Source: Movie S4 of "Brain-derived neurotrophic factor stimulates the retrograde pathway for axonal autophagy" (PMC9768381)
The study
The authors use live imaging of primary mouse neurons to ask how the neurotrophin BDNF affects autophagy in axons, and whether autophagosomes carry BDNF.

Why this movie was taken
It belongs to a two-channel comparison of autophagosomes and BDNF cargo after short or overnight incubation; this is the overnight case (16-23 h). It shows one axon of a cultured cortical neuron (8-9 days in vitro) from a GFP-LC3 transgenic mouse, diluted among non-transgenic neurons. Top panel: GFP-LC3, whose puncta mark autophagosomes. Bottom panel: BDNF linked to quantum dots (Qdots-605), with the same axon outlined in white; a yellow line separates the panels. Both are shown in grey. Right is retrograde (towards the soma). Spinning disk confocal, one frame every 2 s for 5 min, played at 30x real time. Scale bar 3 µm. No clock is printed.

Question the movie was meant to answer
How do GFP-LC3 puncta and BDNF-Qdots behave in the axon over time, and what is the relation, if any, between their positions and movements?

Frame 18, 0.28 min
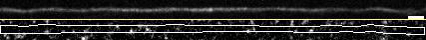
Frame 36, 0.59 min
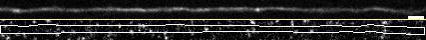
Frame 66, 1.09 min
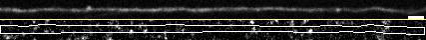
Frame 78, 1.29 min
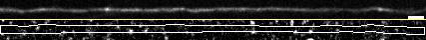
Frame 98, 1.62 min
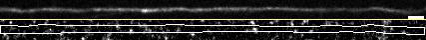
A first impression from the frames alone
Different autophagosomes stall at the same places, at different times. The earlier notes treated each stall as a property of one organelle or its local track. Comparing positions across the sheets suggests fixed sites. At ~39 µm the first LC3 punctum pauses around 0.25-0.33 min, and a later one is held there around 2.4-2.8 min. At ~60 µm the former leader nearly stops around 2.84-3.28 min, and the next autophagosome is held within about 0.5 µm of that position around 3.85-4.41 min. At ~16-17 µm the early follower hesitates around 1.09-1.14 min, and overlapping organelles stop there around 4.03-4.28 min. Re-use of positions favours a property of the axon (microtubule ends, a varicosity or presynaptic site, a resident mitochondrion or ER contact) over purely organelle-intrinsic motor tug-of-war. The sites are permissive: the first leader crosses ~60 µm without an obvious stop and faint puncta pass the stalled ones. Pausing is frequent, so chance coincidence is possible.

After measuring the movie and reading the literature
Different autophagosomes halt at the same axon spots
In one nerve fibre, at two spots, two different recycling packets heading for the cell body stopped within about 0.2 micrometres of each other at different times while others passed straight through, but one movie cannot rule out coincidence.

The decisive tests are missing or negative. No microtubule, synapse or mitochondrion was labelled, and the only other movie in which clustering could be tested (S1) shows none beyond chance. What follows concerns one axon.

Autophagosomes here travel towards the soma in runs broken by halts. At 39 µm the first organelle stops for 6-8 s; about two minutes later another stops 0.19 µm away for about 30 s. At 60 µm a faint organelle rests for about 24 s and leaves, and then a second stops for about 38 s at the same position to within measurement error. Raw frames show both. So 2 of 3 named sites hold, two organelles each. At the third, 16-17 µm, the early organelle only slows; its true pause lies 0.8 µm from the later one's.

The spots are leaky: of the five well-tracked organelles, two of four reaching 39 µm paused, and two of three reaching 60 µm.

Is it more than chance? The plain pair count gives p=0.03-0.04 at the finest tolerance under one definition and non-significant values under most others. Weighting by stall length gives p=0.01-0.07. These variants were chosen after seeing the data. At 60 µm the organelles also lie 0.33 µm apart across the axon. A residence-time correlation looked strong, but steady synthetic puncta gave similar values, so I dropped it.

I put 55% on a local property of the axon and 40% on coincidence. The cause is untested. A GFP-bright varicosity is disfavoured: slow spots do not follow background GFP, and the test detected planted cases in 49 of 60 simulations. Bends and static Qdots showed no significant relation, but that test's sensitivity is unknown.

The source paper plots these tracks in Fig. 5B without discussing where they halt. The nearest known result is in worm axons, where synaptic vesicle precursors pause or pass at the same positions, assigned to microtubule ends. LC3-positive amphisomes also stop preferentially at boutons in rat axons. What remains new is a small example: at two unmarked spots, successive autophagosomes halting in one mouse cortical axon. Testing it needs many axons, a pause definition fixed beforehand, and EB3, synaptophysin and mitochondrial markers.

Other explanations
1. Chance coincidence of frequent pauses, about 40%. For: B alone makes six pauses; p ranges 0.01-0.54 over variants; S1 null. Against: the match of A and C to B's longest stalls.

2. If real, microtubule ends (about half of the 55%): same-position pausing and passing is published in worm axons. No marker here.

3. If real, bouton or varicosity (about a quarter of the 55%): LC3/SIPA1L2 amphisomes prefer boutons. Against a GFP-bright varicosity: slow spots do not follow background GFP (r=-0.10, p=0.34); the test found planted GFP-peak pauses in 49 of 60 simulations and 1 of 60 random ones. Boutons without brighter GFP remain possible.

4. Static Qdots or axon bends: no significant relation (r=0.13, p=0.10; r=-0.12, p=0.32); sensitivity not tested for these two.

5. Tracker or fixed-pattern artefact, <5% for the long stalls, which are plain in raw frames. Short pauses of faint tracks are unsafe: false pauses 0.48 per track at low brightness, 0 at brightness 70, near A's 79.

6. Jam behind a parked organelle: possible at 16-17 µm; at 39 and 60 µm the first had left.

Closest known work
Nearest: PMC7873188 (opened), C. elegans synaptic vesicle precursors pause or pass at the same kymograph position; frequent pause positions are taken as microtubule ends; about 73% pass. Same: recurrent leaky positions, including retrograde cargo. Differs: cargo, organism, many vesicles per site.

PMC6884526 (opened): LC3b/SIPA1L2 amphisomes stop preferentially at labelled boutons in rat hippocampal axons. Same: LC3 organelles halting at defined places. Differs: scored against a synaptic marker; repeat use of one spot by successive organelles not seen in the passages read.

PMC9718525 (opened): dense core vesicles slow and pause at synapses in vivo. Differs: cargo.

PMC9008462 (opened): BDNF-Qdots alternate active and paused phases; shared sites not seen in passages read.

PMC10304398 (abstract only): LRRK2 hyperactivity raises autophagosome pauses by motor imbalance. PMC6333918 (abstract only): late endosomes often pause on mitochondria.

Left as new: only the example, two successive autophagosomes at one unmarked spot in a mouse cortical axon, at two spots.

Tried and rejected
Residence-time correlation: mean r=0.27, p=0.002 in S4, and r=0.07, p=0.02-0.05 in S1. Rejected: in S4 it survives removal of both named sites and has a broad lag peak, and constant-speed synthetic puncta in the real kymograph give mean r=0.13-0.22, 95th percentiles 0.30-0.53.

A hand estimate of 0.0007-0.006 for the double match ignored the other tracks and was made after the fact; replaced by the five-track simulation.

Tracking S2: abandoned, identities cannot be followed.

Landmark tests: none significant.

